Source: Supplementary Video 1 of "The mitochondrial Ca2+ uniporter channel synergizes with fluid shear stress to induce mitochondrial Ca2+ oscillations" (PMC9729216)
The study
The authors culture human umbilical vein endothelial cells (HUVECs) as monolayers in parallel-plate flow chambers, expose them to arterial-level fluid shear stress (12 dynes/cm2), and study calcium inside the mitochondria, with and without overexpression of the mitochondrial calcium uniporter (MCU).

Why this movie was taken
It shows cells that do not overexpress MCU, the comparison for the MCU-overexpressing cells. All cells received an adenovirus for mito-GCaMP6, a calcium indicator targeted to the mitochondrial matrix (green, brighter when mitochondrial calcium rises). The movie is a single panel, a widefield epifluorescence view with a 63x objective. The protocol is 1 min without flow, then 9 min of steady flow, captured at 1 frame per second and saved at 30 frames per second. No clock, flow marker or scale bar is visible in the two frames seen. The file has about 354 distinct frames, fewer than the 600 expected for 10 min, so the exact time of each frame, and of flow onset, is uncertain.

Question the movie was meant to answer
Does mitochondrial calcium change in these cells when they are exposed to flow, and if so, when, in which cells and with what time course?

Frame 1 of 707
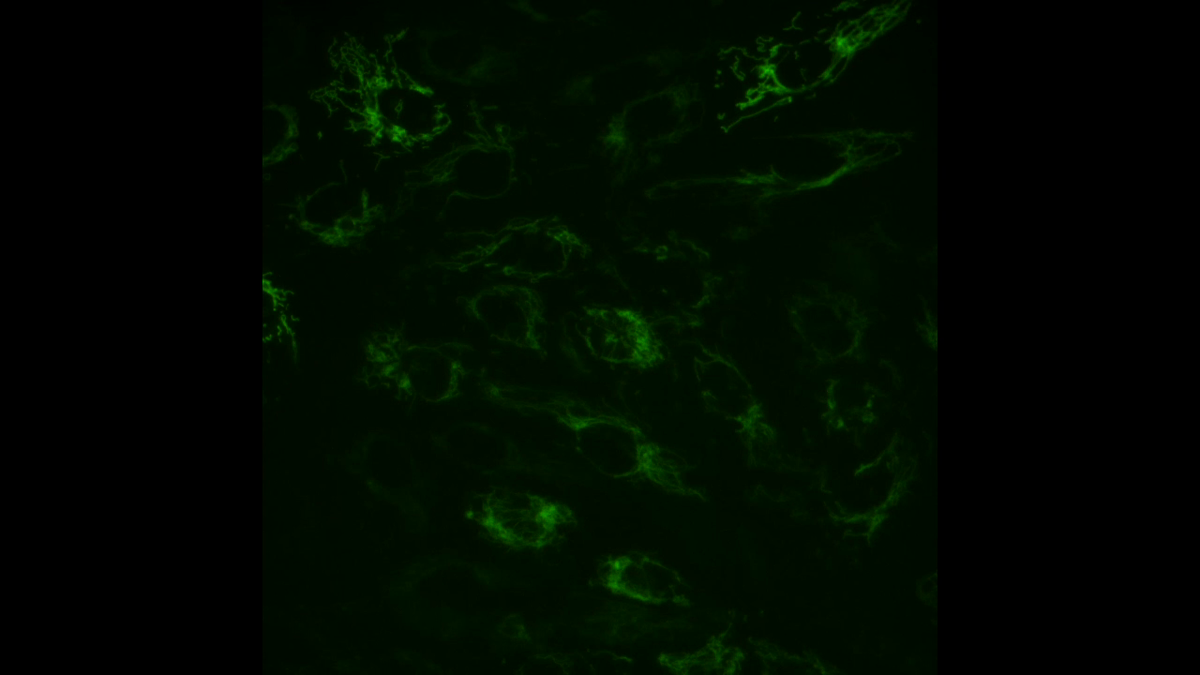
These endothelial cells are at rest, before flow if the stated protocol holds, with mitochondrial calcium probably near baseline. Mito-GCaMP6 in the matrix outlines thread-like, branching mitochondria crowded around dark oval nuclei and reaching into the thin cell periphery. Most networks look tubular and connected, though a few cells also have short, separate pieces, and some are stretched into long bundles.

In endothelium generally, shear is sensed by channels such as Piezo1 and by ATP release acting on purinergic receptors. Calcium then enters across the plasma membrane or leaves the ER through IP3 receptors. Where the ER lies close to mitochondria, local calcium opens the uniporter complex, and the negative matrix potential pulls calcium in; sodium–calcium exchange removes it more slowly. Matrix calcium can stimulate dehydrogenases and ATP production, but overload is harmful. These cells have only their native MCU, so the experiment asks how much of a flow-triggered signal normal uptake passes into the matrix.

Neighbours already differ severalfold in brightness, but one frame cannot separate resting calcium from indicator expression, and blurred cells may simply be out of focus. Each cell must therefore be judged against its own baseline: a calcium rise should brighten existing mitochondria without needing them to move.

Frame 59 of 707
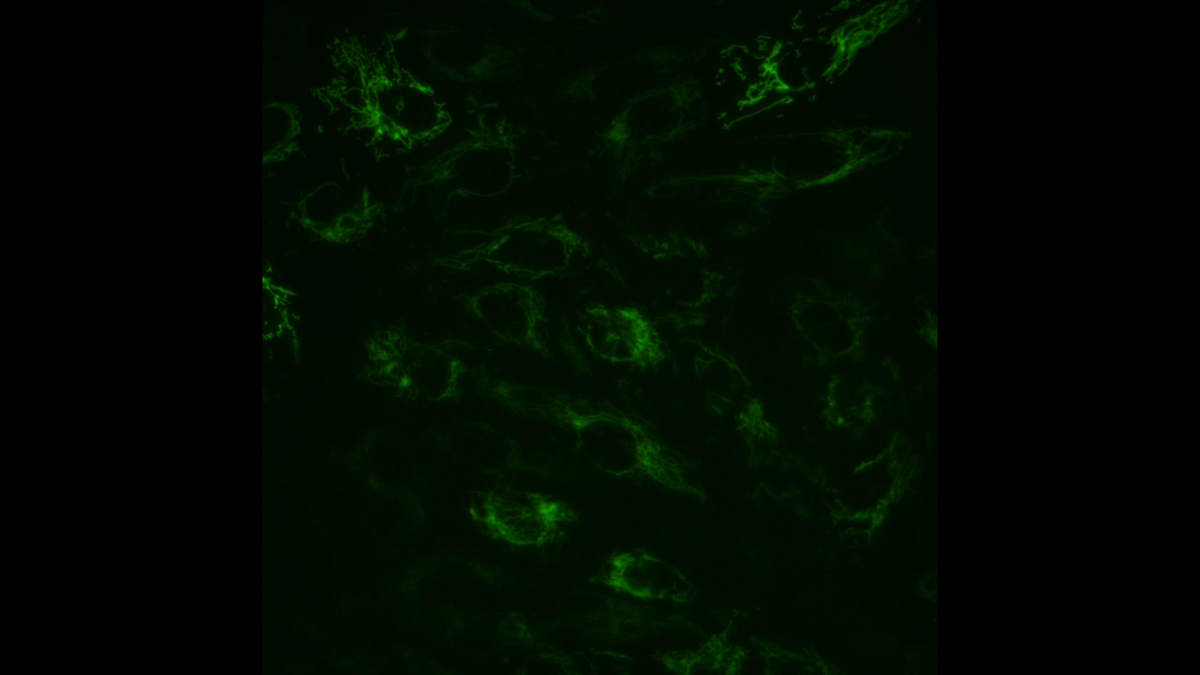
The endothelial cells are still holding a steady mitochondrial calcium baseline: no cell shows a sustained rise in mito-GCaMP6 above its own starting level, and the bright and dim neighbours keep nearly the same ranking. If the file spans the stated protocol, this interval is probably still before flow, so it gives a resting reference rather than evidence that native MCU fails to respond. The persistent differences between cells fit unequal indicator expression, although unequal resting calcium remains possible.

The mitochondria themselves are not static. In the brightly labelled cell with many short pieces, the strand that ran along the nucleus between the perinuclear cluster and the long bundle now has a gap, and a cell near the centre loses part of its thin perinuclear strand. Fission, or transport of tubules along microtubules, could produce this, but a slight focus change could hide a thin tubule too. Because these changes are local and bring no brightening, they look like ordinary network remodelling rather than a calcium response.

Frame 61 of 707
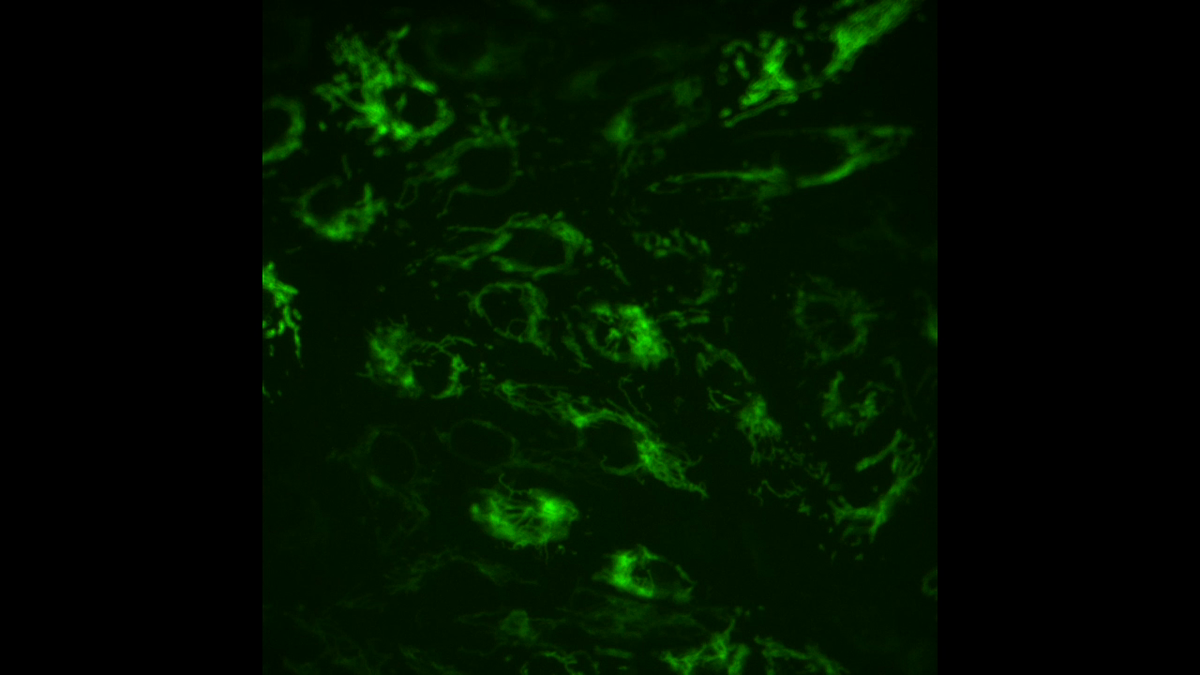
Mito-GCaMP6 roughly doubles across almost the whole monolayer, in bright and dim cells alike, between one frame and the next. If the file spans the protocol evenly, this falls near the expected flow onset, so native MCU may be passing a shear-triggered cytosolic calcium rise into the matrix. The signal rises along existing networks, as an indicator response should.

The step is hard to read as calcium alone, because it is so alike in all cells: cells whose resting signals differ severalfold rise by nearly the same factor, almost completely within this one step, and the spaces between cells brighten by about half. Calcium uptake would be expected to begin and climb at different speeds in different cells. In the companion movie of MCU-overexpressing cells, a step of almost the same median size falls at the same frame, which points to a change of exposure or display where the static and flow recordings join.

The field also shifts and the focal plane moves at the same moment: fine mitochondria in the thin lamellae sharpen, while networks in the upper cells blur and look thicker, so swelling cannot be inferred. Blur would not raise the brightness of whole cells. Cell-by-cell decay or repeated rises would favour real uptake. In the cell with many short mitochondria, blur spreads over the gap beside the nucleus, so refusion cannot be judged.

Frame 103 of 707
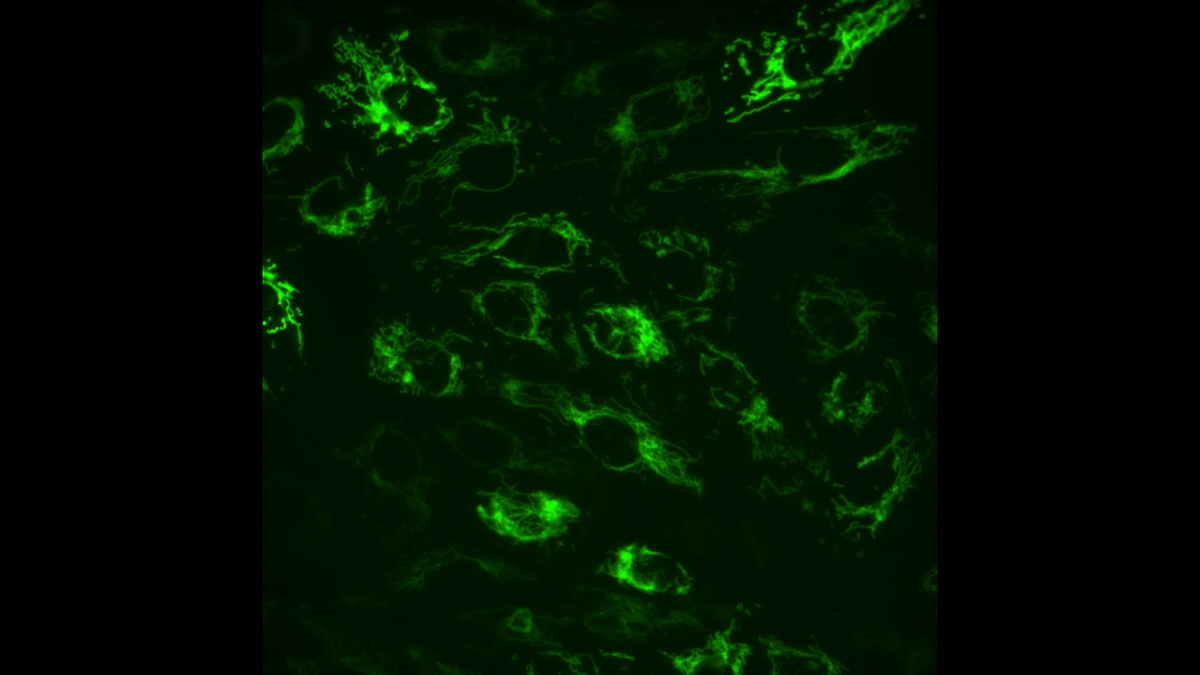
One dim cell beside the dense cap-like one gives its own mitochondrial calcium transient, while the rest of the monolayer holds its new mito-GCaMP6 level. Its whole network brightens smoothly by about a quarter, peaks about 20 s after the step if the file spans the protocol evenly, and has lost much of the gain by this frame. In the cap-like neighbour there is no matching rise. A gradual rise and fall confined to one cell is what uptake through native MCU followed by sodium–calcium exchange could produce. Focus is an unlikely cause, because the same tubules were already sharp at the step without being this bright.

Most other cells creep up only a few percent together, with no wave between them, and dim neighbours stay dim. Focus returns almost at once to the sharpness it had before the step, yet the twofold gain remains, so refocusing did not make it. The choice is between a changed exposure or display and a shared calcium plateau, and the single responding cell shows that real signals here are slower and more individual than the step.

The thickened networks resolve back into thin, branched tubules around the nuclei, including fine strands crossing the nuclear region, so the thickening was blur, and there is no visible swelling or widespread fragmentation to suggest calcium overload. In the bright cell with many short mitochondria, the gap beside the nucleus is still there, so it was a real break between the cluster and the bundle.

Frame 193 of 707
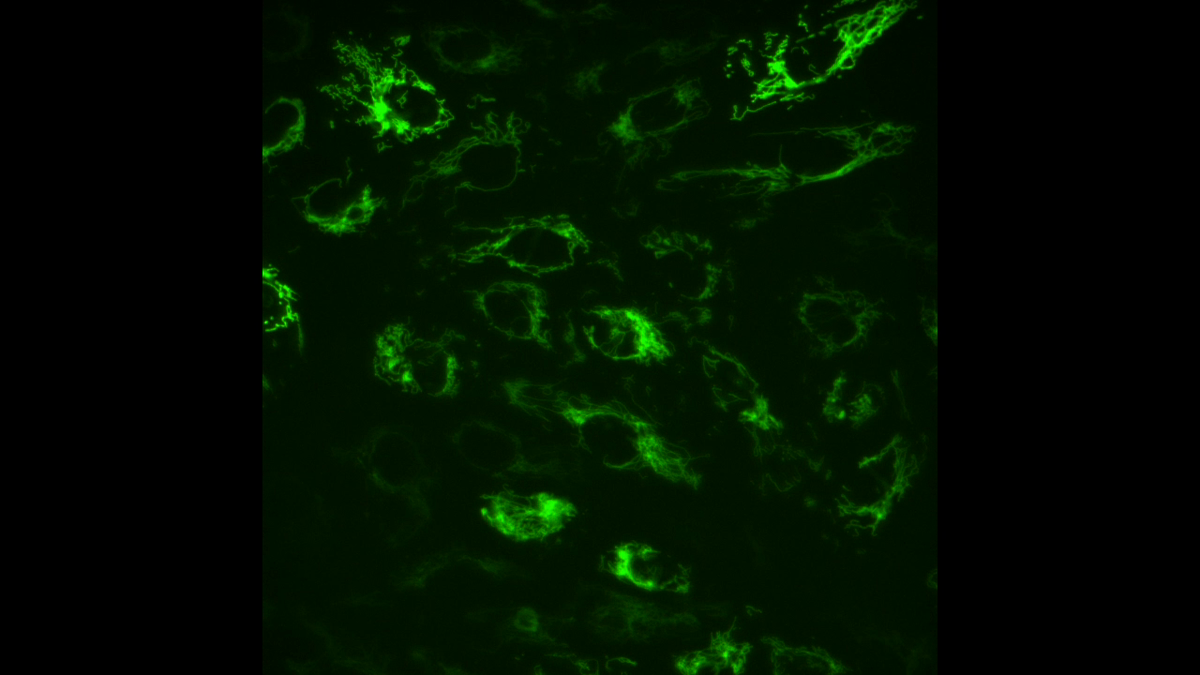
Most of the monolayer holds its mitochondrial signal, but the long bundle in the bright cell with many short pieces begins to flash. Its tubules brighten together by about a tenth for a few seconds and fall back, twice clearly within this interval, while other cells do not flash with it. The detached cluster stays unchanged during the first flash and almost unchanged during the second, so cluster and bundle behave as separate networks, or even as two neighbouring cells. Such flashes fit brief calcium uptake through native MCU. Mito-GCaMP6 cannot exclude the other known cause: GCaMP6m also responds to pH (PMC11554577), and matrix alkalinization flashes can spread through connected mitochondria (PMC3981180).

Elsewhere each cell keeps its ranking and loses only about 5% over 45–75 s or so, with no wave between cells. That leaves any shared rise from the earlier step on a near-plateau, where uptake could balance sodium–calcium exchange. The fine mitochondria in the thin lamellae fade while those beside the nuclei persist, which fits a slow focus drift upward better than calcium loss.

The networks also rearrange. In the bright cell, the strand beside the nucleus now joins cluster and bundle, and the rods below have shifted, probably through microtubule transport and perhaps fusion. Most tubules elsewhere stay long and branched, so there is no sign of overload.

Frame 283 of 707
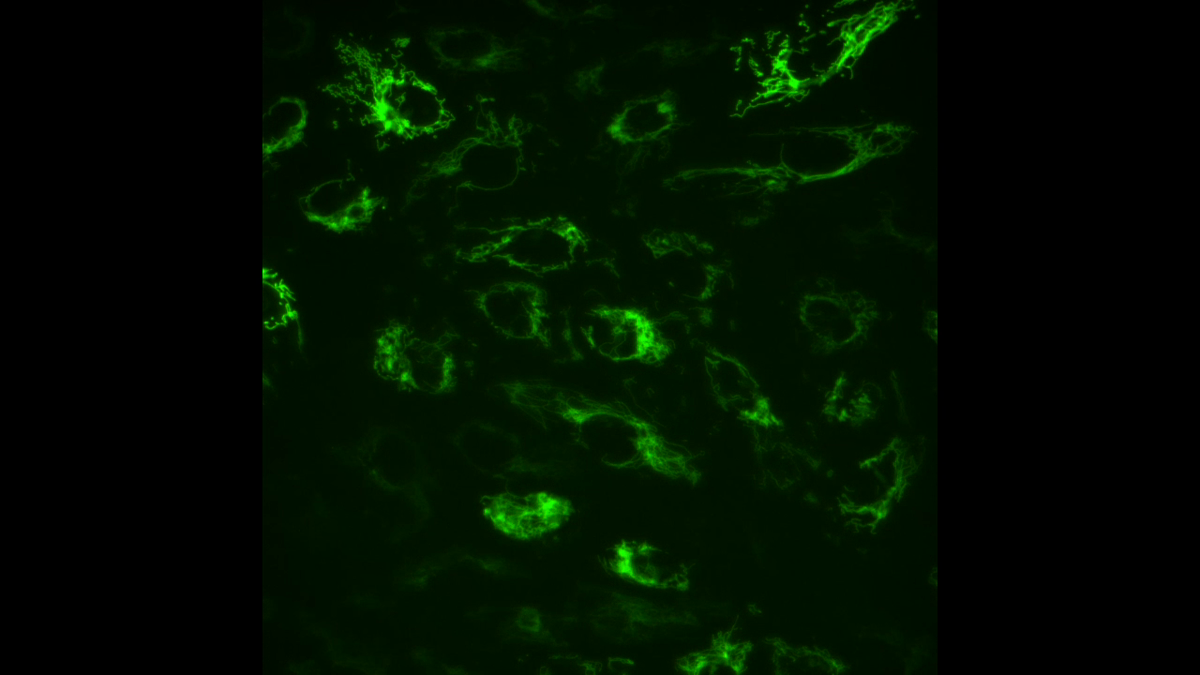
One endothelial cell, beside the two bright elongated cells, pulls in while the rest of the monolayer keeps its shape. Soon after the previous frame its mitochondria begin to draw inward quickly, from a stretched oval with outlying strands to a compact ring about a fifth shorter, leaving faint strands behind on one side. The dark nuclear space shortens too, so the whole cell is probably contracting and rounding, rather than just moving mitochondria inward along microtubules. Actomyosin tension, driven by Rho kinase or calcium–calmodulin, could do this, as could partial loss of adhesion under flow; this movie cannot separate them. The ring looks brighter, but the cell's total mito-GCaMP6 signal barely changes, so closer packing accounts for most of it.

Other cells do give small, brief signals. A dim cell, whose thin tubule curls round its nucleus, brightens throughout its network by nearly a tenth, then returns within about 10 s. The long bundle in the bright cell gives weaker flashes, and one more cell flickers faintly. Each event stays in its own cell, and none is seen in the contracting cell, so native MCU may be passing isolated calcium pulses into the matrix, with brief pH flashes as the alternative. They are too small and scattered to be a shared response, and most cells lose about 5% over the interval. Elsewhere the tubules only rearrange locally, without general fragmentation.

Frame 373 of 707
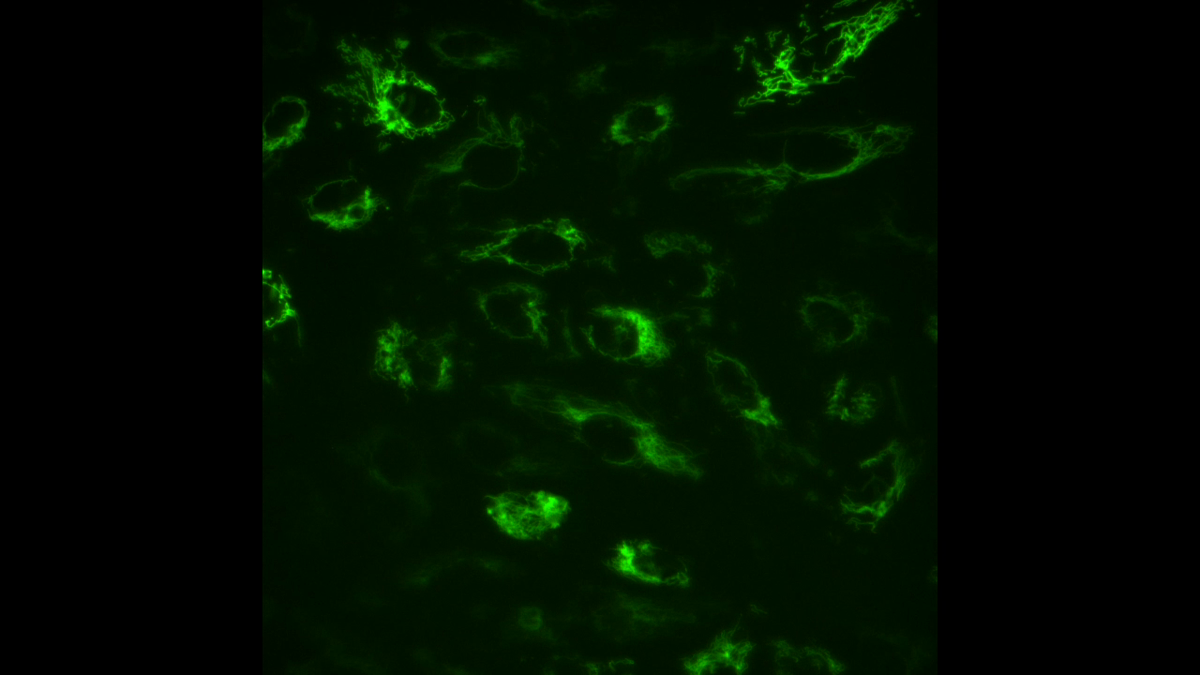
The long bundle in the bright cell flashes again, twice within several seconds, and the second flash, a rise of about a tenth, is among its strongest. Its tubules brighten together for only a few seconds, and the cluster on the other side of the nucleus does not respond. At about the same time, one side of the network in a cell near the middle brightens slightly. Brief calcium uptake through native MCU could produce such flashes, as could matrix pH changes; being confined to parts of a few cells, they are not a monolayer-wide response to flow, and no wave links them.

Mito-GCaMP6 otherwise dims gradually in most cells, by about 6% over 45–75 s or so, most obviously in faint networks and fine outlying tubules. Slow calcium efflux could contribute, but bleaching would explain a shared fade at least as well, and softening focus exaggerates the loss of thin tubules, so this is not clear recovery from a flow response.

The contracted cell stays compact and tightens only slightly. Its mitochondrial ring neither spreads again nor brightens, so the contraction has slowed without a visible matrix calcium signal. Several other networks draw in a little at one end, including the dense cap-like one. Mild cell retraction could do this, although loss of faint tips from focus would look similar.

In the bright cell, the join between cluster and bundle has thinned, and the cluster now looks like separate rods. Local fission or transport is likely, without general fragmentation across the monolayer.

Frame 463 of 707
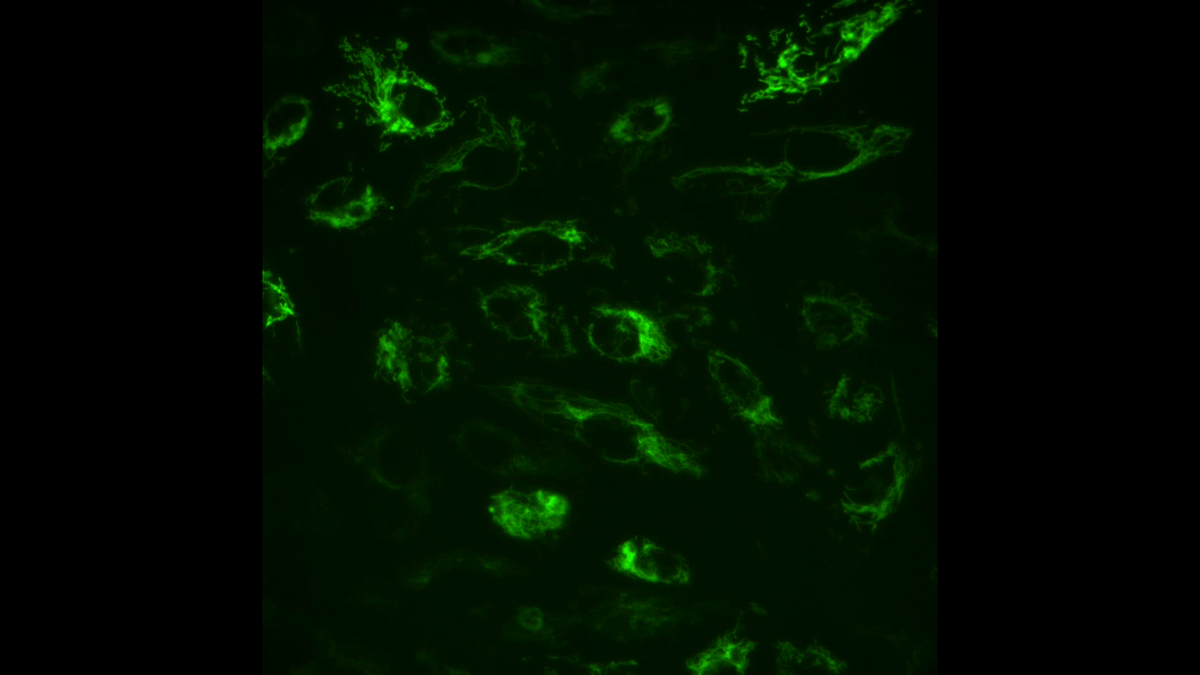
The dimmer of the two elongated cells gives one brief mitochondrial flash early in this interval: its network brightens by several percent over a few seconds and then falls most of the way back, without its neighbours following. Native MCU may have passed a short calcium pulse into that cell's matrix, though a pH flash would look the same. No cell gives a large or regular oscillation, and no wave passes between cells, so if flow is on it is still producing no shared new uptake.

Most cells meanwhile lose another 6% or so. Fine tubules in the thin cell periphery become visible again, including strands beyond the ends of the long central network, while mitochondria in the bright cell with many short pieces look thicker and softer. A focus shift toward the lower, flatter parts of the cells explains both, so this is not swelling. It means that some of the apparent retraction at network tips in the last interval was focus. The overall fade was not just focus, however, because whole-cell signal keeps falling while the tubules sharpen; bleaching or slow matrix calcium loss remains.

The contracted cell keeps its compact mitochondrial ring and tightens a little more, so its rounding was a lasting shape change. Elsewhere most networks remain long and branched, with small local rearrangements but no widespread fragmentation.

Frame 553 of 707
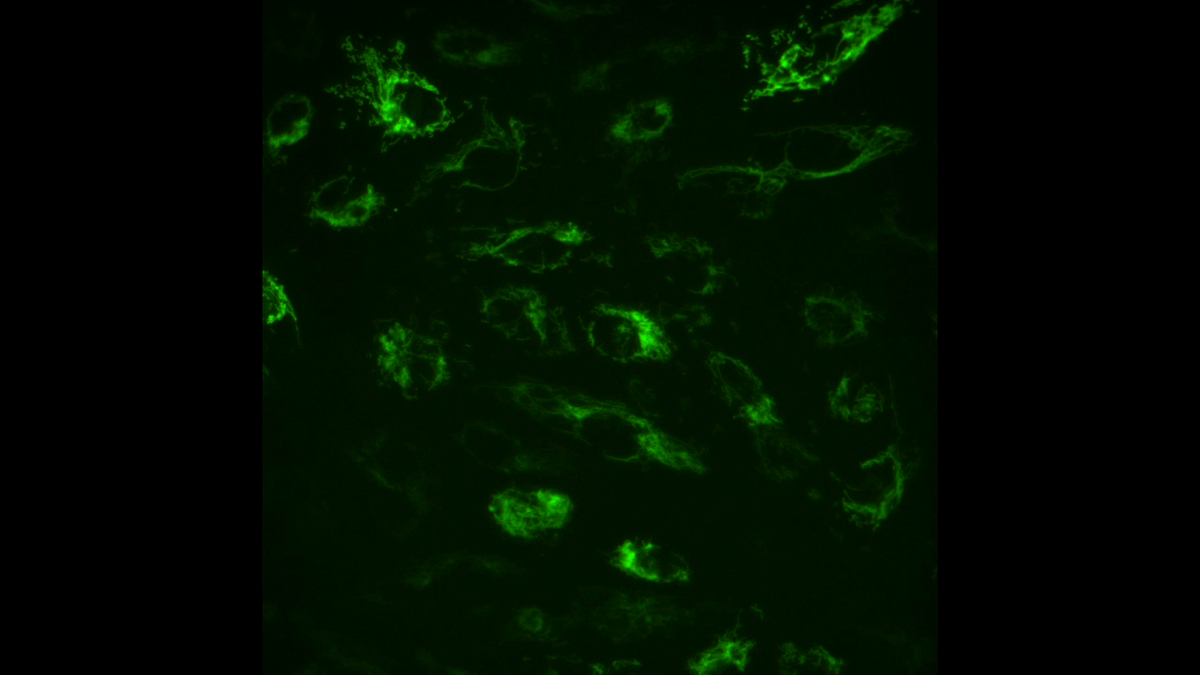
Mitochondrial calcium shows no shared response, and individual signals are now rare and small. The mitochondrial cluster of the bright cell brightens by about 6% for a few seconds, this time without the long bundle, and a fainter flicker appears at about the same moment in the dim cell whose thin tubule curls round its nucleus. Each could be a brief uptake event through native MCU or a matrix pH flash. The remaining networks dim together by about 7% over 45–75 s or so, and bright and dim neighbours keep their ranking, so if flow is on, any further uptake is balanced by efflux or too small to detect.

The networks keep remodelling cell by cell. In the bright cell with many short pieces, tubules along the lower edge of the cluster again form a nearly continuous strand into the long bundle. Just above the middle of the monolayer, an elongated network loses the open loop at its tapered end as its strands draw together and fray. Microtubule transport, fusion and fission could all contribute, though small focus changes may hide some links.

The repeated joining and thinning in the bright cell argues against progressive fragmentation. Most other networks keep their form, with no general swelling or new cell contraction to suggest calcium overload.

